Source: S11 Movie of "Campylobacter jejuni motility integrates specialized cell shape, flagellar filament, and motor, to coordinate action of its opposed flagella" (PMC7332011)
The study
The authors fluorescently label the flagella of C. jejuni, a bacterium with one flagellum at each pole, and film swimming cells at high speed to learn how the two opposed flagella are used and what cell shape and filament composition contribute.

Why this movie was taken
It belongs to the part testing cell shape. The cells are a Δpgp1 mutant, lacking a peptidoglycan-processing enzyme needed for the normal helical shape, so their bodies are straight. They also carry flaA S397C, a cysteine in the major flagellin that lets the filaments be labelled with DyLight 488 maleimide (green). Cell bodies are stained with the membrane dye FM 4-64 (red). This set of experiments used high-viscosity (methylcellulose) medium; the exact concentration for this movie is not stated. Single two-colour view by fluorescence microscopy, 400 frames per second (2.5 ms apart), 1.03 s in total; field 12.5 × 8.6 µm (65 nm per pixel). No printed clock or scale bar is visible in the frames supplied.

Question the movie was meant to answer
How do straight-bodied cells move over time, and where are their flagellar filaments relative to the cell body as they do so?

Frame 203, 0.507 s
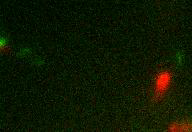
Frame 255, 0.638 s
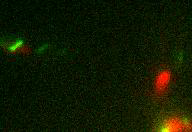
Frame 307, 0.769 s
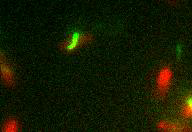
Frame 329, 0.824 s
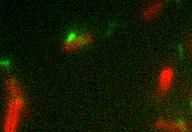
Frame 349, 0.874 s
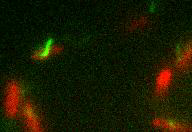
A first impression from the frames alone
Wrapped filament hardly turns while the free filament pulls the cell backward at normal speed. Frames: the cell backs about 3.8 µm at near 29 µm/s. The FlaA bar over the body changes phase slowly only about once in 0.1 s, while the free filament ahead cycles about every 15 ms. Inference: the free flagellum does the pulling. A filament jammed onto the body should roll with the counter-rotating body, so a nearly fixed bar means either that the body rolls very slowly, perhaps because the attached helix adds rotational drag, or that the wrapped motor's spin cancels the roll. Backing about as fast as advancing suggests the wrapped filament may add little thrust even in forward runs.

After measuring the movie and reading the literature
Wrapped flagellum stands still while cell backs up
In one straight-bodied Campylobacter cell, both times it was pulled backward by its free flagellum, the flagellum wrapped around its body almost stopped turning as seen by the camera, though it turned 34-70 times a second in two of its three forward runs.

What could not be tested comes first: the roll of a straight body cannot be read, and no second cell pulled backward was found. The standstill below is seen in 2 of 2 reverse runs of one cell; its cause is not shown.

This straight Campylobacter mutant swims with one flagellum wrapped round its body and the other free. In the movie one cell goes forward, backs up, goes forward, backs up again and goes forward. The first reader noticed that the wrapped filament hardly turned in the second backward run.

That is right. In a frame fixed to the cell, the wrapped filament gives diagonal stripes in forward swimming and an almost flat band in reverse. In reverse run 2 it makes about one turn in 160 ms, mostly within one 45-50 ms step, while the free filament turns backward at 56-73 Hz. Reverse run 1 looks the same, though one of three analysis wavelengths gives -12 Hz. In forward runs 1 and 3 the same readout gives 34-70 Hz, so the method can see rotation. Reverse speed is 28-36 um/s against 34-39 forward.

The source paper already says the free filament does the pulling in this movie, and that the wrapped filament switches direction. It does not report that it nearly stops.

Why does it stop? In the forward run after reverse run 1, the free filament and cell do nearly the exact opposite of that reverse run, yet the wrapped filament goes from still to -54 Hz. Passive riding on the body in both runs would give equal and opposite rates. One account is that its motor stayed clockwise: in reverse this cancels the body's roll, and after the free motor switched the two add. But a simple fit of this idea predicts the wrong sign of the small drift in all three parts of reverse run 2, and the stop-step-stop pattern favours sticking. A jam in reverse only is nearly as likely.

In an S10 cell of the same strain, the wrapped filament turned backward at about 70 Hz in 2 of 2 stops, so standing still is not a rule. One wild-type-shaped cell in S5 showed matched forward waves of about 110-120 Hz.

The idea that wrapped filaments add little thrust is not supported here: the cell gains 0.67-0.87 um per free turn when the wrapped filament runs normally, 0.40-0.46 when it stands still and 0.34 when it runs backward. This is seven intervals of one cell, and the fit does not carry over to S10 cells.

The nearest other paper opened describes Helicobacter suis swimming with an active wrapped bundle and a resting extended one. The literature search was small. The deciding experiment is an off-axis mark on the body, reading roll and both filament rates together.

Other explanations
1. Wrapped filament jammed on a slowly rolling body, in reverse only (about 35%). For: stop-step-stop pattern; net drift in reverse run 2 is in the direction of body counter-roll; the source says the filament tries but fails to peel off. Against: something must change at the free-motor switch to give -54 Hz in forward run 2, and added drag alone cannot balance the free filament's torque at zero rotation.
2. The filament rolls in place about its own centreline, as considered in the H. suis model (PMC6158295) (about 10%). The label cannot show it; torsion should end it quickly.
3. Coverslip or polymer contact (about 10%). For: sticking. Against: the cell slides at about 29 um/s with the bar travelling along.
4. Aliasing, projection or tracking error (about 5%). Against: the same readout finds 34-70 Hz forward, and single frames agree.
Reader's claim that the wrapped filament may add little forward thrust: not supported in this cell. Advance per free turn is 0.87 and 0.67 um when the wrapped filament turns '+' (2 runs), 0.40-0.46 um when near still (4 reverse intervals) and 0.34 um when it turns '-' (1 run). A two-term fit over 7 intervals gives 0.47 um per free turn plus 0.27 um per wrapped turn, residuals up to 4.4 um/s; free-only leaves -10 to +16 um/s. Against: the fit does not carry over to S10. From positions in a check and rates in a check, cell A moves about 25 um/s where it predicts about 45, and cell B about 36 where it predicts about 48 (different cells and filament lengths). Association in one cell, not causation.

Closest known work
PMC7332011 (source, opened): same cell and same pulled reversal. Left as new: the near-zero wrapped rate in reverse and the opposite-running wrapped filament in forward run 2.
PMC6158295 (H. suis, opened, partly read): nearest other paper. A bipolar cell swims with an active wrapped bundle while the extended one rests, the mirror of this case; some bodies seem not to rotate, read as bundles turning opposite ways; its model separates rigid rotation from rolling in place. Different species and bundles; no near-still wrapped filament during pulling in the passages read.
PMC12820085 (Caballeronia, opened, keyword passages only): wrapped motility in channels; no opposed free flagellum in what was read.
PMC9021275, PMC9765564, PMC5703839 (search openings only, not opened): wrapping, pulling modes or hook locking in other bacteria.

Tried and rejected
Body roll from red-channel wobble: spectral peaks sit near the cutoff or follow the filaments, so not used. Phase tracking of the free filament failed (about 0 Hz where stripes are plain), so signed 2D spectra were used for it. The free filament's sign in S10 cell B is near vertical in the kymograph and was not relied on, so S10 cannot tell whether its two motors matched. Frames 99-131 show the free filament almost stopped while the wrapped one runs at +63 to +84 Hz, but the body is clipped by the field edge, so its speed was not used.

